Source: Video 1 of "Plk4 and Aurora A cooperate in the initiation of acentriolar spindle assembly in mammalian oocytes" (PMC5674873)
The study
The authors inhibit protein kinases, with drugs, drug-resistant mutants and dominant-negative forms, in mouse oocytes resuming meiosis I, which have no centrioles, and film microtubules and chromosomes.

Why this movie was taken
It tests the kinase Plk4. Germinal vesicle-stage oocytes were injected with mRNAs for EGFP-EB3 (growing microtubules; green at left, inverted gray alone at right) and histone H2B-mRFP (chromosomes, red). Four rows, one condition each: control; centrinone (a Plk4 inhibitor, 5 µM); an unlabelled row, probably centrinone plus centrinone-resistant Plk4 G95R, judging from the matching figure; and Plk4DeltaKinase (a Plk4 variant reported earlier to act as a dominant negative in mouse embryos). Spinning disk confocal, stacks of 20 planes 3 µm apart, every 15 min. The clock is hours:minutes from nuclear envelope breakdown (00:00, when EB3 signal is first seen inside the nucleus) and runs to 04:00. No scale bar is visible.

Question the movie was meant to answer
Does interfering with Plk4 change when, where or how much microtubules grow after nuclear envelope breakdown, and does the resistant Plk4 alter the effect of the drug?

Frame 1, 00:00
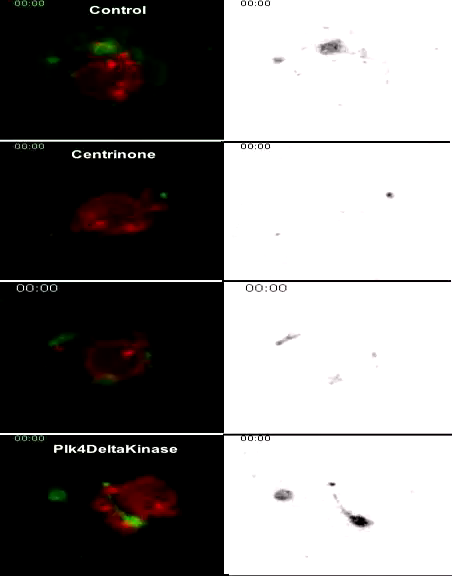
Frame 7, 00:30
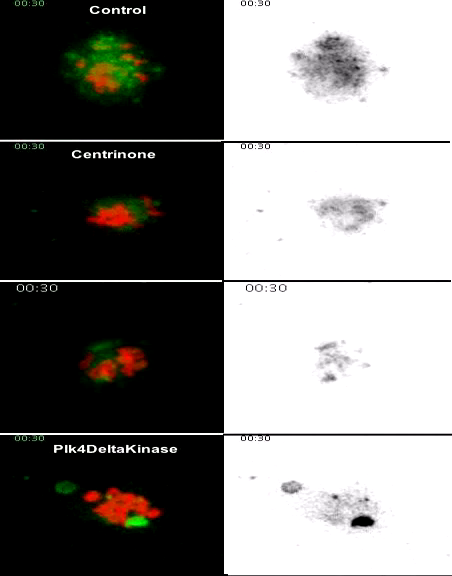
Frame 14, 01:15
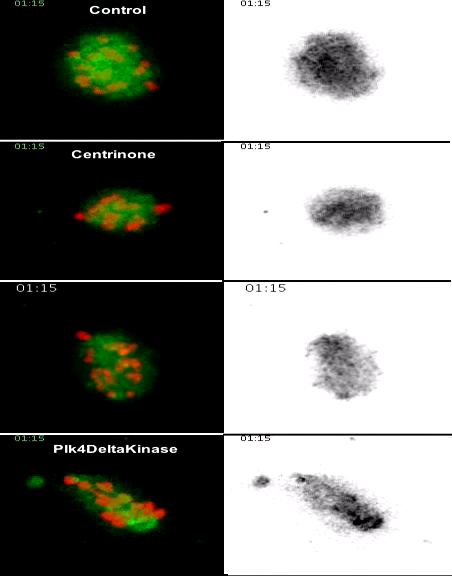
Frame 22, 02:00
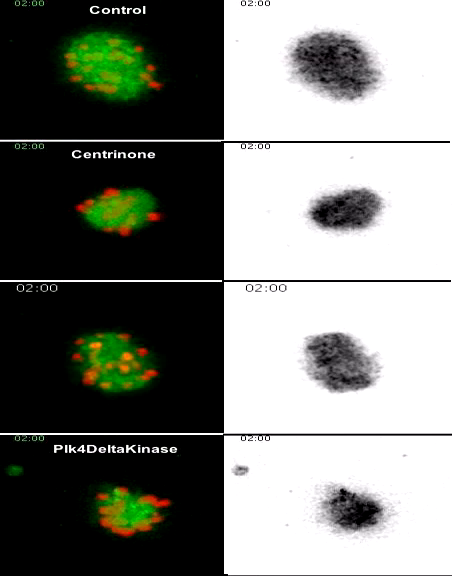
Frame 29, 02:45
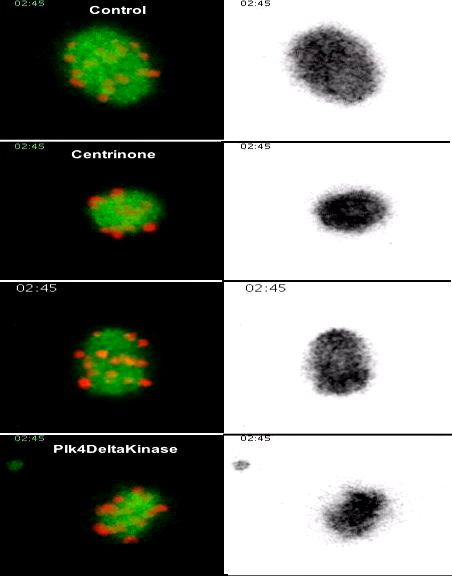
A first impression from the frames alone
A stretched MTOC seems to recoil into one mass instead of fragmenting. Seen: at 00:00 a thin strand runs from the intense focus to a small spot. By 00:15 only a short tail remains and the focus is compact, staying so through 00:45 with a few small spots in the haze. Established: MTOCs stretch and fragment around envelope breakdown. Inference: stretching started here but the bridge retracted or lost its signal, so the defect may lie in severing or keeping fragments apart rather than in starting to stretch. The small spots could be fragments that did detach, and the 15 min interval hides the event.

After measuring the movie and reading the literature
Stretched MTOC bridge fades; a far spot remains
In one mouse oocyte (1 of 1 filmed) making a kinase-less form of Plk4, the thin strand leaving a bright microtubule-organizing mass disappears within 15 minutes, yet a spot remains 11-12 micrometres away, so the images do not show the whole structure pulling back into one mass; whether the piece broke off is untested.

No test that could decide between severing and recoil is possible here: there is no MTOC marker, frames are 15 min apart, and only one Plk4DeltaKinase oocyte is filmed (1 of 1; 0 of 3 other movies have the condition).

The first reader saw a strand between an intense focus and a small spot, and proposed that a stretched MTOC recoiled into one mass because severing failed. The images support part of this. At 00:00 a beaded strand leaves the focus towards a spot 14.5 um away, with a gap at display threshold just below the spot. By 00:15 only a short tail remains, pointing elsewhere. The focus stays one body to 00:45.

A spot nevertheless remains, 12.0, 10.8 and 10.7 um from the focus at 00:15, 00:30 and 00:45. It keeps its place over those times far better than chance (0.05, 0.003). This counts against full recoil. It is not proof of breakage: the link across the first interval is moderate (0.03 raw, 0.07 registered), the distance shortened by 26%, the spot dimmed at 00:15, and a second spot of similar contrast appears by 00:30. The focus also brightened at 00:15, but so did the reference body, and the focus is saturated. Microtubule signal is drawn together later, at 01:30-02:00.

The label matters. Fig. 1D marks green as GFP-DeltaK plus EGFP-EB3, so the mass may be tagged protein as much as microtubules. Full-length Plk4 cRNA gives one large MTOC with tiny foci, and tagged Aurora A can look similar, though the Video 2 oocyte does not. Against a pure tag effect, a centrinone oocyte with no tagged Plk4 listed also keeps one compact focus to 0:45 (Fig. 1B), whereas MTOC number and size do not change significantly with centrinone in fixed oocytes. A fragmentation defect is neither shown nor excluded.

Mouse MTOCs are known to stretch into ribbons and fragment around envelope breakdown, and to re-merge when KIF11 is blocked (PMC4501430). Ribbons also occur in controls here. My reading is ordinary stretching with partial breakage (about 50%). Rivals are partial recoil (25%), a filament without MTOC protein (18%) and full recoil (7%).

The paper prints this oocyte in Fig. 1D and, in the passages read, does not discuss the strand. What is new is one example of a known kind of event. Interest is low.

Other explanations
1. Partial recoil, about 25%: the near part of the bridge retracted after, or without, detachment of the far piece. For: short tail at 00:15, larger focus, spot-focus distance down 26%. Against: the reference body also brightened at 00:15, the focus is saturated, and a spot remains. Test needed: mass transfer in an unsaturated recording; cannot be run.
2. A microtubule bundle or GFP-DeltaKinase filament without MTOC protein that disassembled at NEBD, about 18%. For: shared green channel, no PCM marker. Against: a beaded ribbon joined to a focus is typical of stretched MTOCs. Test needed: pericentrin or Cep192; cannot be run.
3. Full recoil with failed severing, as first proposed, about 7%. For: the later spots could be new foci (first link 0.03-0.07). Against: gap at 00:00 and a spot 12 um away at 00:15. Test needed: 30-60 s imaging; cannot be run.
Projection or focus change (20 planes, 3 um apart) could also hide a thin strand; spot and focus remain visible.

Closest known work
Nearest: PMC4501430 (opened). MTOCs stretch into ribbons and fragment around NEBD; with monastrol they merge back into one large MTOC after NEBD. Same: ribbon at NEBD, and re-merging as a known outcome. Differs: Cep192 label, KIF11 block, many oocytes. 
PMC6168266 (opened): injected Plk4 cRNA gives one large MTOC plus tiny foci. Same: injected tagged Plk4, one mass and tiny foci. Differs: full-length Plk4, prophase I.
PMC3898710 (opened): DeltaKinase lacks kinase and degron domains and gives monoastral spindles in embryos. Differs: no strand or recoil in the passages read.
PMC5674873 (source, opened).
PMC4319955, PMC9307276: search openings only.
Left as new: only one DeltaKinase oocyte in which a strand fades while a spot and one large mass remain; no mechanism.

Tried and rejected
Signal transfer from strand into focus: rejected, the focus is saturated and the reference body brightens too. Old strand path at later times: ridge clear at 00:00 (positive control), not separable from haze afterwards, so a faint bridge is not excluded. Object counts across panels: display scaling differs between rows and VX-680 gives no objects, so descriptive only. Two scripts failed and were rerun (a check as 30, a check as 37).

